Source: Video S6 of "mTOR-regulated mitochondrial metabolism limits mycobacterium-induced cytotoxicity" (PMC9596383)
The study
The authors infect zebrafish larvae and human THP-1 macrophages with Mycobacterium marinum (Mm), a close relative of the tuberculosis bacterium, and test what mTOR and cell metabolism do in infected macrophages.

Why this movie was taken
It compares larvae homozygous for a nonsense mutation in mtor (fh178) with mTOR-sufficient siblings, infected with either wild-type Mm or Mm lacking the ESX-1 secretion system (ΔESX-1). Macrophages express YFP (Tg(mpeg1:YFP), green); bacteria express tdTomato (magenta); the grey background is the transmitted-light view of the larva. Larvae were injected through the caudal vein at 2 days post-fertilization and filmed alive, anaesthetised in agarose, by confocal microscopy at 2 days post-infection. The clock (h:min:s) reaches 5:57:00. Scale bar 100 µm. The first and last frames show different fields, so the conditions probably run one after another with the clock restarting; their order is not known from the material available. Arrows are author annotations.

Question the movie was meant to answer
How do infected macrophages behave over about 6 h, and does this differ with host mTOR genotype or bacterial ESX-1?

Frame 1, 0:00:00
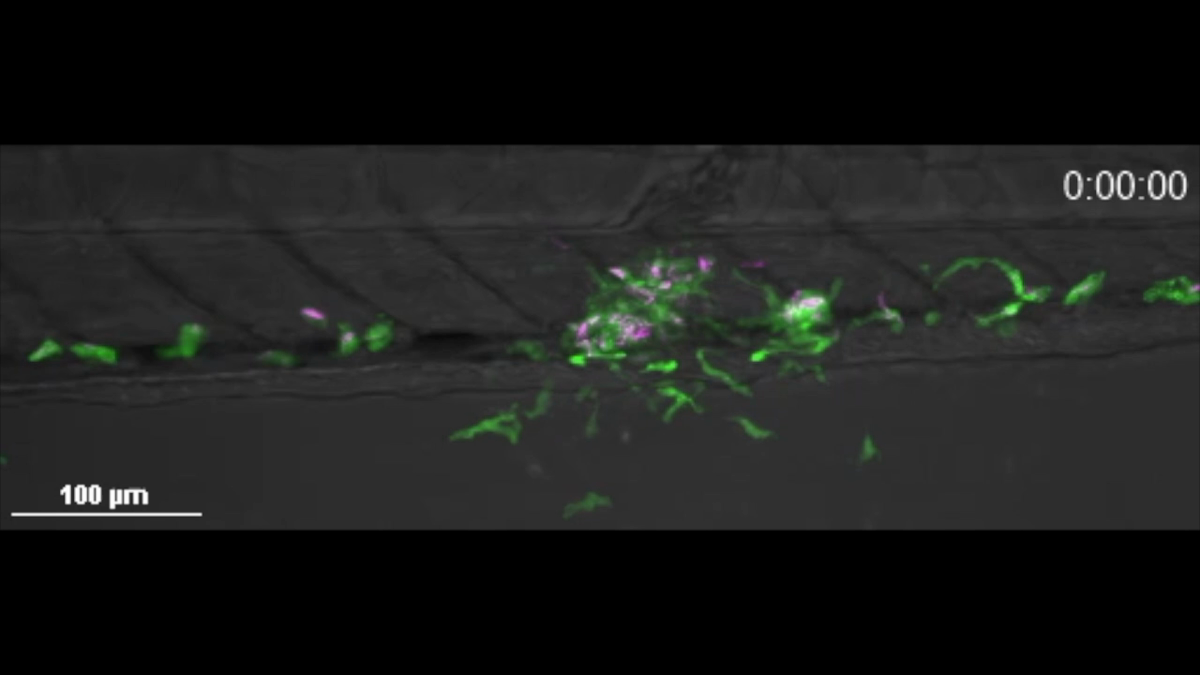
Macrophages in this larval tail are holding *M. marinum* two days after the bacteria entered the blood. Normally these cells patrol the vessels and tissue, engulf microbes and digest them in phagosomes. Mycobacteria survive that uptake, and infected cells recruit more macrophages into aggregates, the first stage of a granuloma. From other work, ESX-1 helps the bacteria damage the phagosome membrane and promotes host-cell death and spread, while mTOR drives the host cell's growth and energy metabolism. The experiment asks whether losing either one changes how long infected macrophages survive.

Here the infection is already focal: a large and a smaller cluster lie below the muscle segments, around the caudal vein, with tdTomato bacteria largely overlapping mpeg1:YFP. Most bacteria are therefore probably intracellular, though overlap in projection cannot prove it. A few bacterial patches lack obvious YFP and could be extracellular, in dim or dying macrophages, or in another cell type. Around the clusters, elongated and branched macrophages, many without visible bacteria, extend into the ventral fin, a shape typical of living, migratory cells. The disturbed tissue above the large cluster may be injection damage, which could also attract macrophages. Genotype and strain are unknown here. Death would show as rounding, fragmentation or YFP loss, with bacteria left behind.

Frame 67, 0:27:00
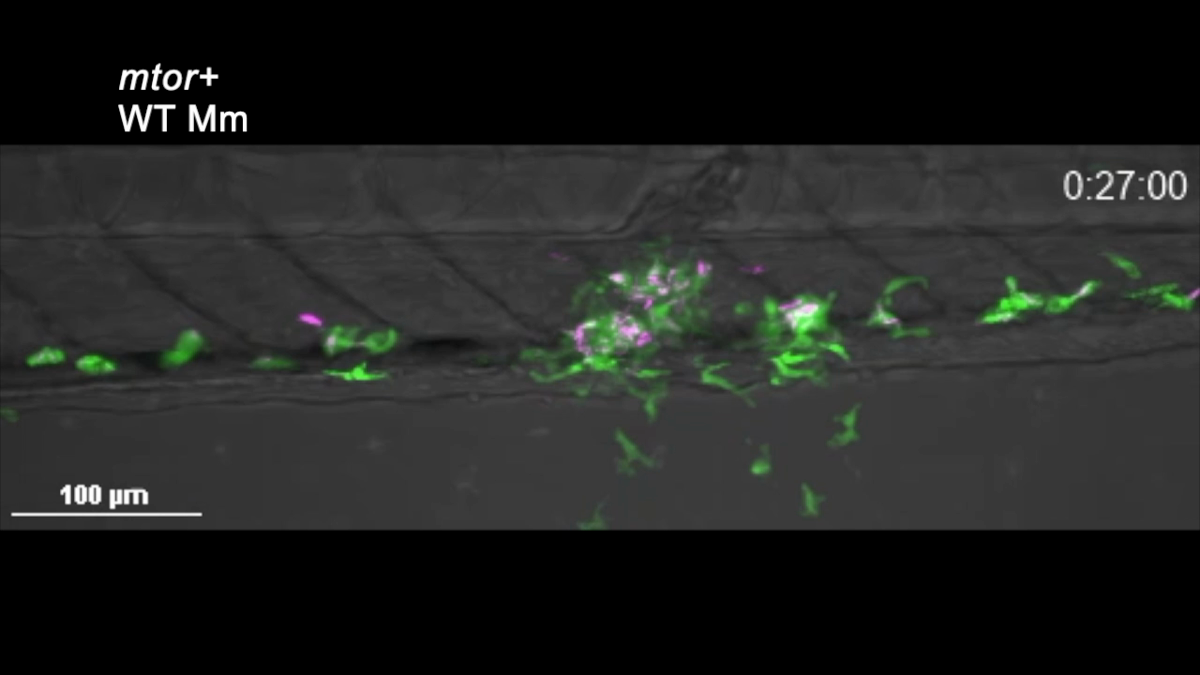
The label now settles what was open earlier: this is an mTOR-sufficient larva carrying wild-type Mm, so both host mTOR and bacterial ESX-1 are intact. Its macrophages behave as two populations. Those without visible bacteria crawl continually through the ventral fin and along its base, changing shape and position so much between views that individuals are hard to follow. Near the vein, one cell draws in a long arched process by about 18 min, probably through actin remodelling and contraction.

The bacteria-laden macrophages in both clusters stay put, keeping their tdTomato pattern and YFP. Bacterial load, adhesion or confinement by neighbours could each explain this. In other zebrafish work, ESX-1-competent mycobacteria speed macrophage recruitment to infected cells. Here, elongated macrophages extend and shift beneath the smaller cluster, but net accumulation is not clear. No infected cell clearly dies. The isolated bacterial patch without obvious YFP also stays in place, with no clear sign of uptake.

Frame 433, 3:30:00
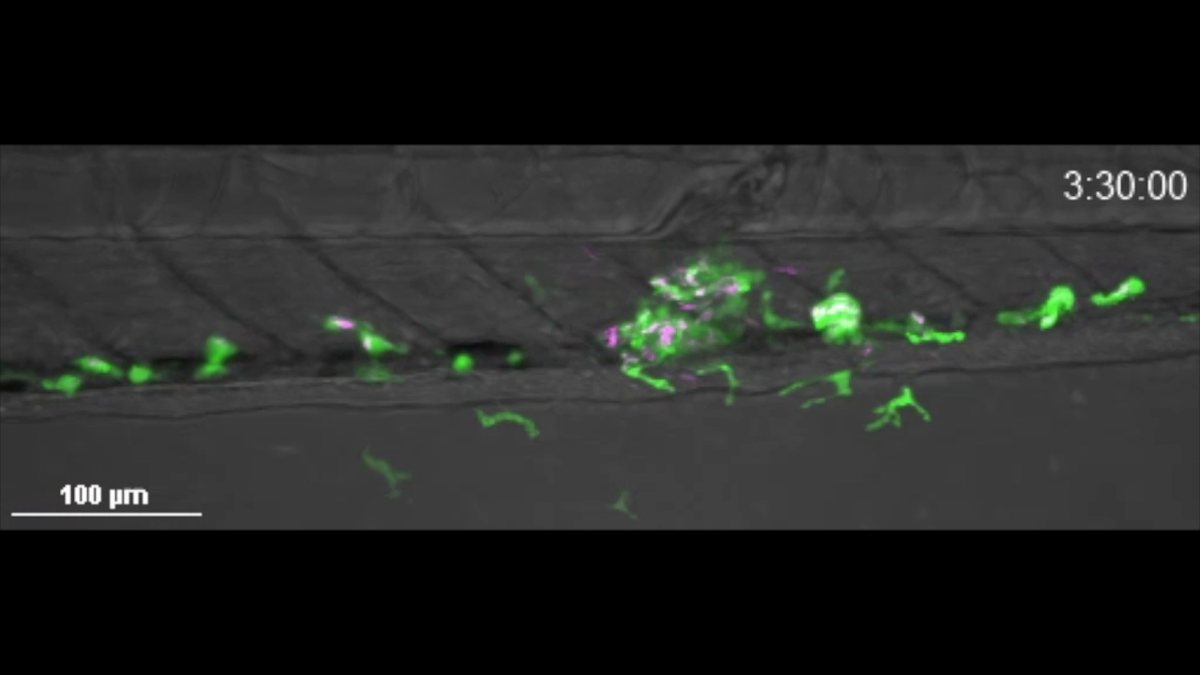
The infected macrophages hold their bacteria while their contacts reorganise. The smaller cluster, irregular and fringed at first, draws into a compact ball by about 2 h and stays round and strongly YFP-positive, with tdTomato still overlapping. Rounding can precede death, but about 90 minutes of retained YFP argues against completed lysis; contraction, tighter packing or departure of neighbours could explain it. The larger cluster also looks denser in its lower part, though whether newcomers joined is unclear.

Macrophages without visible bacteria keep crawling. They thin out in the ventral fin and beneath the smaller cluster, some lying along the vein further on at 1:30–2:00, so traffic is not simply one-way recruitment. At 3 h one stretches a very long, thin process under the large cluster.

The isolated patch beside the vein, bare at 0:36, lies within a dim YFP outline by 0:42 and keeps it, while a neighbouring infected macrophage stays close below. YFP appearing within six minutes suggests contact or uptake, though a dim host cell coming into focus is possible. Another patch between the clusters remains without obvious YFP, so nearby macrophages do not inevitably clear such bacteria.

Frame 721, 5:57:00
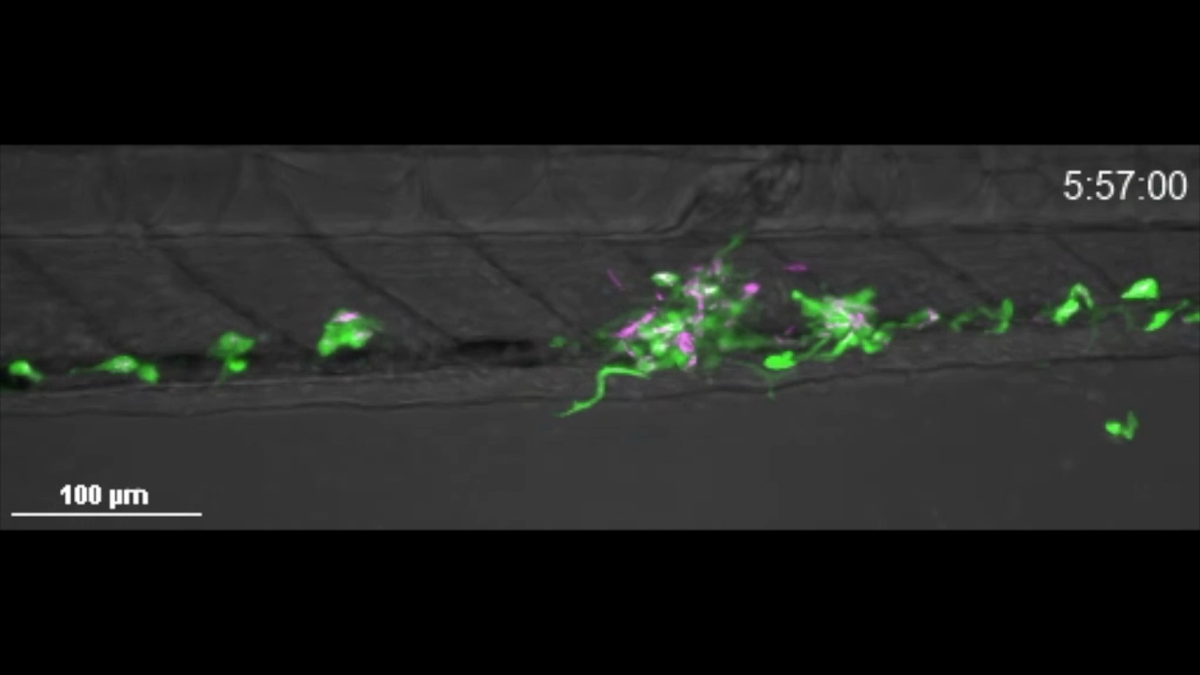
The infected foci keep remodelling, and macrophages now gather more closely around the bacteria. The compact ball loses its outline from about 4 h. Between 4:42 and 5:09 elongated YFP-positive macrophages or processes appear along its flank, and by the end they radiate around a tdTomato-containing core. Recruited cells could be embracing an infected cell, or the rounded cells could be re-spreading. A rounded cell may also have died and been engulfed, but I see no clear lysis.

At the isolated patch further along the vein, the neighbouring macrophage, itself carrying bacteria and stretched thin around 4:00–5:00, draws up against the patch's dim host, and they form one compact body by 5:30. Infected cells are therefore gathering together there, as expected at the start of a granuloma. The fin meanwhile nearly empties, which fits recruitment, though cells could also leave the imaged volume.

In the larger cluster, the YFP-covered area falls by only about a tenth from 5:00 to 5:51 while its tdTomato patches keep their places, so no local host loss is evident. The patch between the clusters still lacks obvious YFP. Overall, most infected foci in this mTOR-sufficient larva retain YFP-positive macrophages for six hours despite intact ESX-1.

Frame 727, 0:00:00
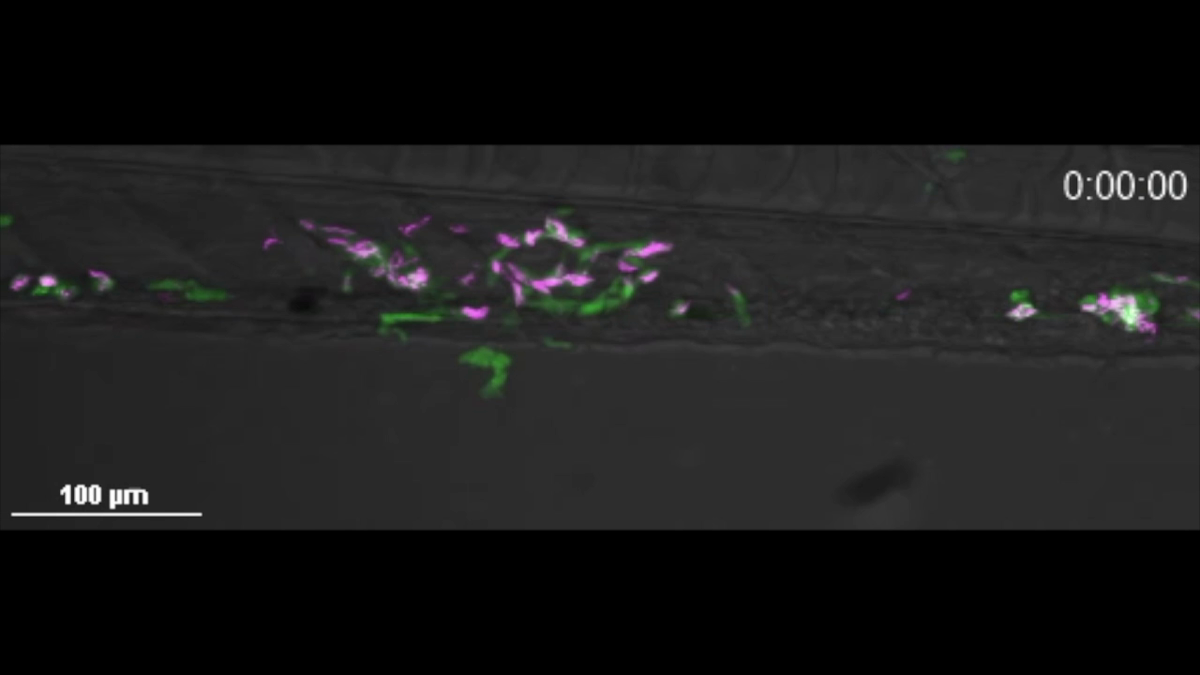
This is a different larva. The clock has restarted, so nothing here continues from the previous cells, and its mTOR genotype and bacterial strain are not yet shown. Infection is again concentrated along the ventral tail, but fewer macrophages seem to accompany the bacteria. In the main focus, tdTomato bacteria form elongated patches and a loose ring, many with only thin or dim mpeg1:YFP beside them, whereas the first larva's clusters were more fully filled with YFP.

Macrophage loss before filming could produce this pattern, and in other zebrafish work mycobacteria released from dying macrophages grow extracellularly, often as cords. Elongated or dim host cells, or different imaging depth and brightness, could also explain it, so this single view does not demonstrate death.

Macrophages are not absent: a compact focus further along the vein still combines strong YFP with bacteria, and several YFP-positive cells without obvious bacteria lie below the main focus and in the fin. Whether the infected ones keep their YFP is now the test.

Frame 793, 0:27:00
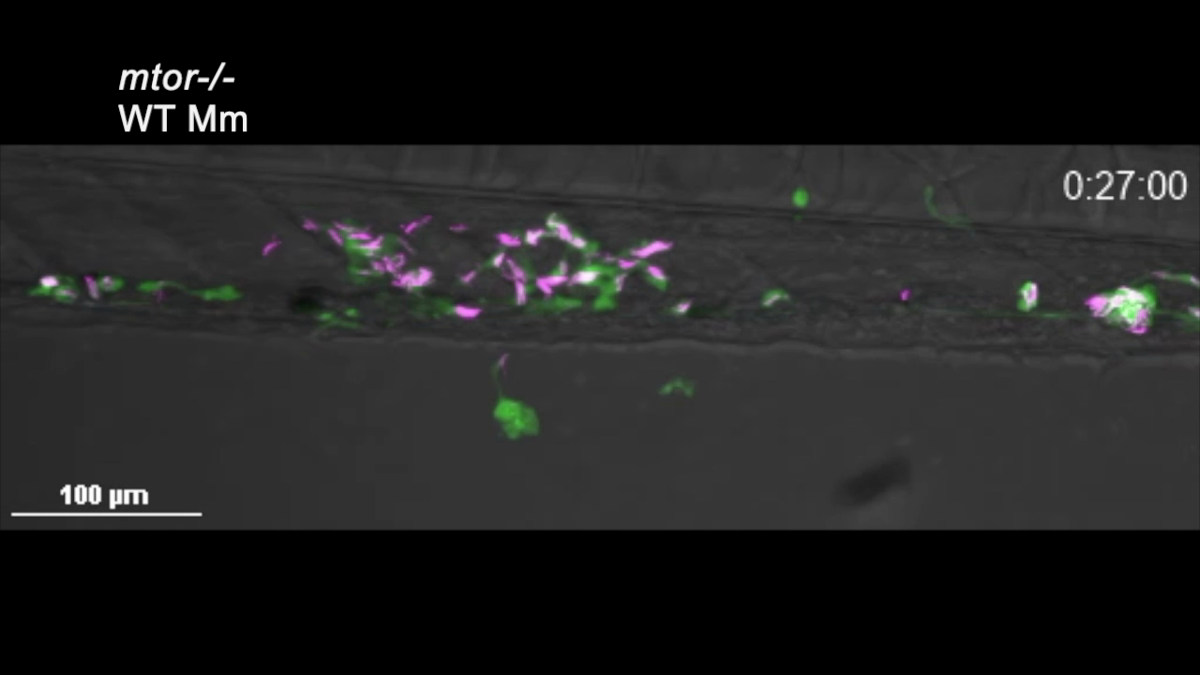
This larva lacks host mTOR and carries wild-type Mm, so ESX-1 is intact, and its surviving macrophages still crawl and remodel. In the fin, a branched macrophage stretches away from the body, then by 24 min gathers into a lobed body trailing a thin process. A tdTomato streak lies along that process near the fin base, so the cell may be carrying, dragging or contacting bacteria. mTOR loss therefore has not abolished motility; whether it slows it cannot be judged from one larva.

Most bacteria in the main focus stay put, but one patch on its flank, with little YFP at first, moves about 15 µm outward by 12–15 min and returns by 27 min under a YFP cap. Such an excursion is too far for bacteria lying loose in tissue, so this patch was probably being carried by a dim macrophage or another cell type. YFP also broadens among neighbouring bacteria by 24–27 min. Some apparently bare bacteria may thus have thin or dim hosts, while others remain without obvious YFP. The compact focus stays strongly YFP-positive, and a small infected cell beside it changes shape.

An elongated cell at the fin base breaks into dim, separate pieces. That could be early fragmentation, or branches of a migrating cell leaving focus; death is not established.

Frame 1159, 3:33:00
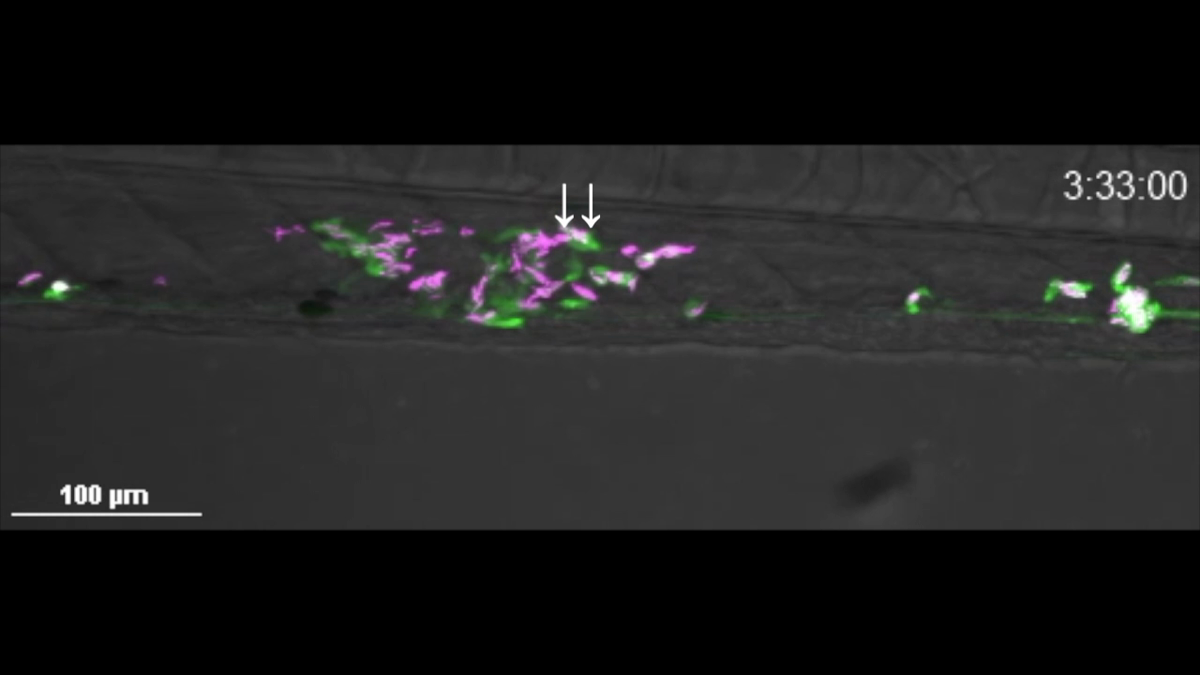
Macrophages without mTOR still reach the bacteria, but the main focus begins to lose individual hosts. At the authors' first arrow, a bacteria-packed cell with strong YFP at 0:33–0:48 turns speckled by 0:57, and by 1:03 part of its tdTomato lies bare while the rest stays beside YFP. At the second arrow, on the same flank, YFP-positive processes draw into a bright, rounded cell by 2:00–2:15, which shrinks to small bodies by 2:30 beside the bacteria. Both losses fit macrophage death. The bacteria stay in focus, so a focal shift alone is unlikely, though host departure remains possible. A small YFP-positive body then encloses some of these bacteria to 3:33, perhaps by re-uptake.

Replacement still works. At the focus edge nearest the fin, YFP touches a bare bacterial patch by 0:45 and wraps much of it by 1:30, suggesting uptake. The branched fin macrophage proves to be infected: tdTomato rides inside it, then trails at its rear as it reaches the fin base at 1:00. Overall YFP in the focus therefore falls by only about a sixth between 1:30 and 3:33.

The elongated fin-base cell is probably intact, since a continuous thin process lies there again by 0:39. The compact focus stays brightly YFP-positive. The fin is empty from 1:30, leaving few visible replacements nearby.

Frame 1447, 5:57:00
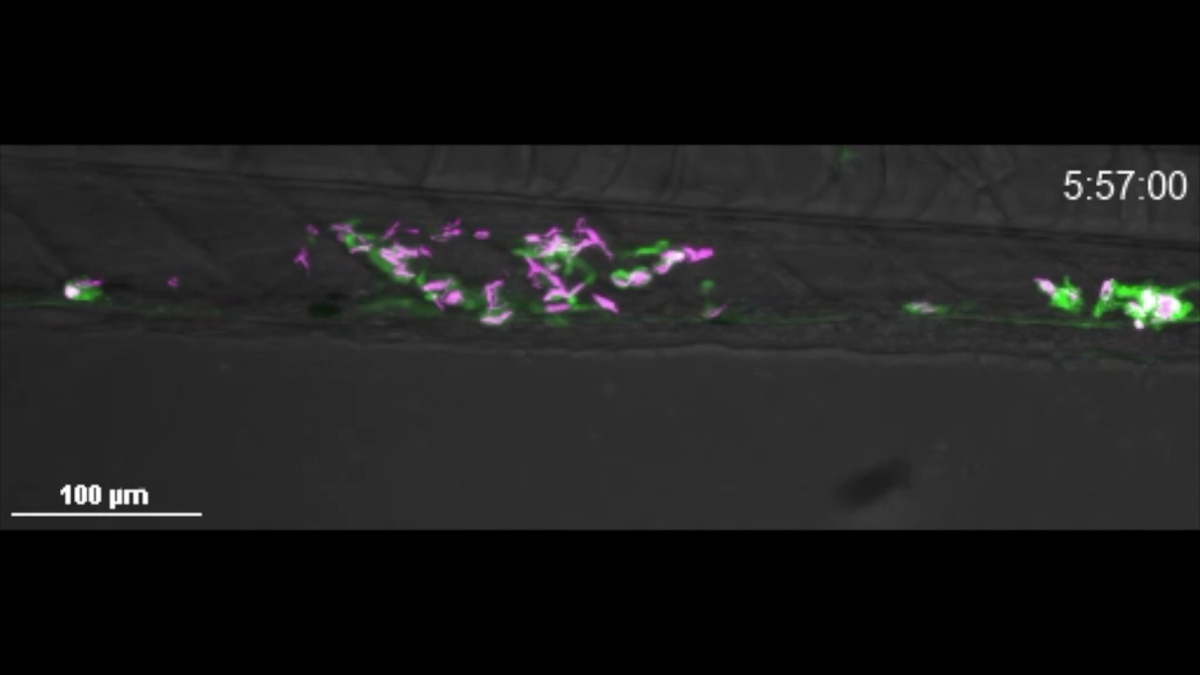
Without mTOR, the main focus loses another host abruptly while its bacteria stay. At the paired arrows, an infected macrophage keeps strong YFP beside its tdTomato until about 3:48. It breaks up at 3:51, and by 3:57 the bacteria lie bare in place and spread into a new arrangement, the YFP on them roughly halving within 12 minutes. Such sudden loss, with the bacteria still sharp, fits lysis and bacterial release far better than a focal shift. In other work, mTOR-deficient macrophages die faster in an ESX-1-dependent way, and neighbours more often fail to engulf them before they lyse [PMC12893048].

These bacteria stay bare to 5:57. The bright cells along the focus edge nearest the fin also fade, and the YFP-covered area in this half of the focus falls by about a third by 5:00, then partly returns. Loss is incomplete: the other half keeps its cover, the small host at the second-arrow site still encloses bacteria at the end, and YFP spreads over the outlying bacteria from 5:27.

The compact focus behaves differently. Infected macrophages approach and separate, and at 5:09 one stretches out long processes, so carrying bacteria does not prevent movement. The core looks richer in tdTomato and poorer in YFP at 5:09, then is more broadly enclosed by YFP by 5:42–5:57. Newcomers may be engulfing a dying cell, or residents may be respreading.

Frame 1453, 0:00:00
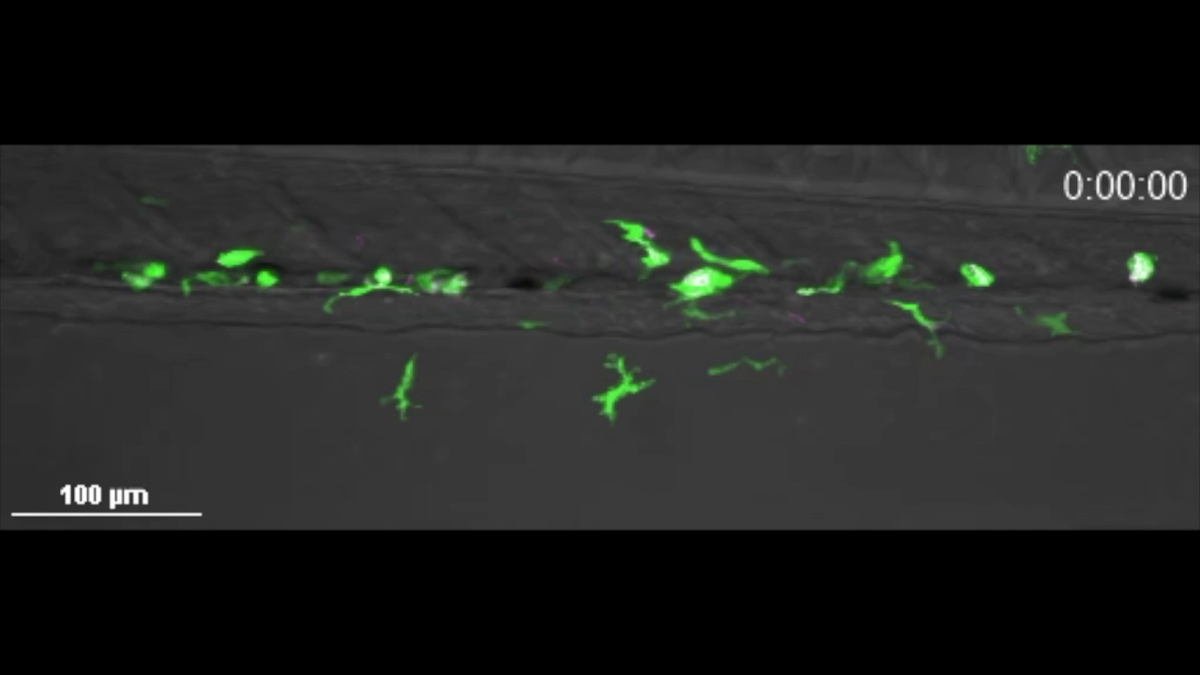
A third larva begins here, with the clock restarted and its genotype and strain not yet shown, and its macrophages appear to be containing the infection cell by cell. Instead of clustered bacteria with patchy host cover, as in the mTOR-deficient larva, single macrophages or small groups are spread along the caudal vein. Several carry tdTomato within strongly YFP-positive bodies, including a large, swollen one mid-tail and a rounded one further along the vein. Only a few faint bacterial specks lie beside or away from YFP.

Intact hosts around most bacteria would fit little macrophage death so far. In other work, mycobacteria lacking ESX-1 survive inside macrophages but spread poorly between them, so this could be a ΔESX-1 infection; a lower starting dose or less advanced infection could look the same. Branched macrophages without obvious bacteria occupy the fin, leaving uninfected cells available nearby. Whether the loaded cells keep their YFP is the test.

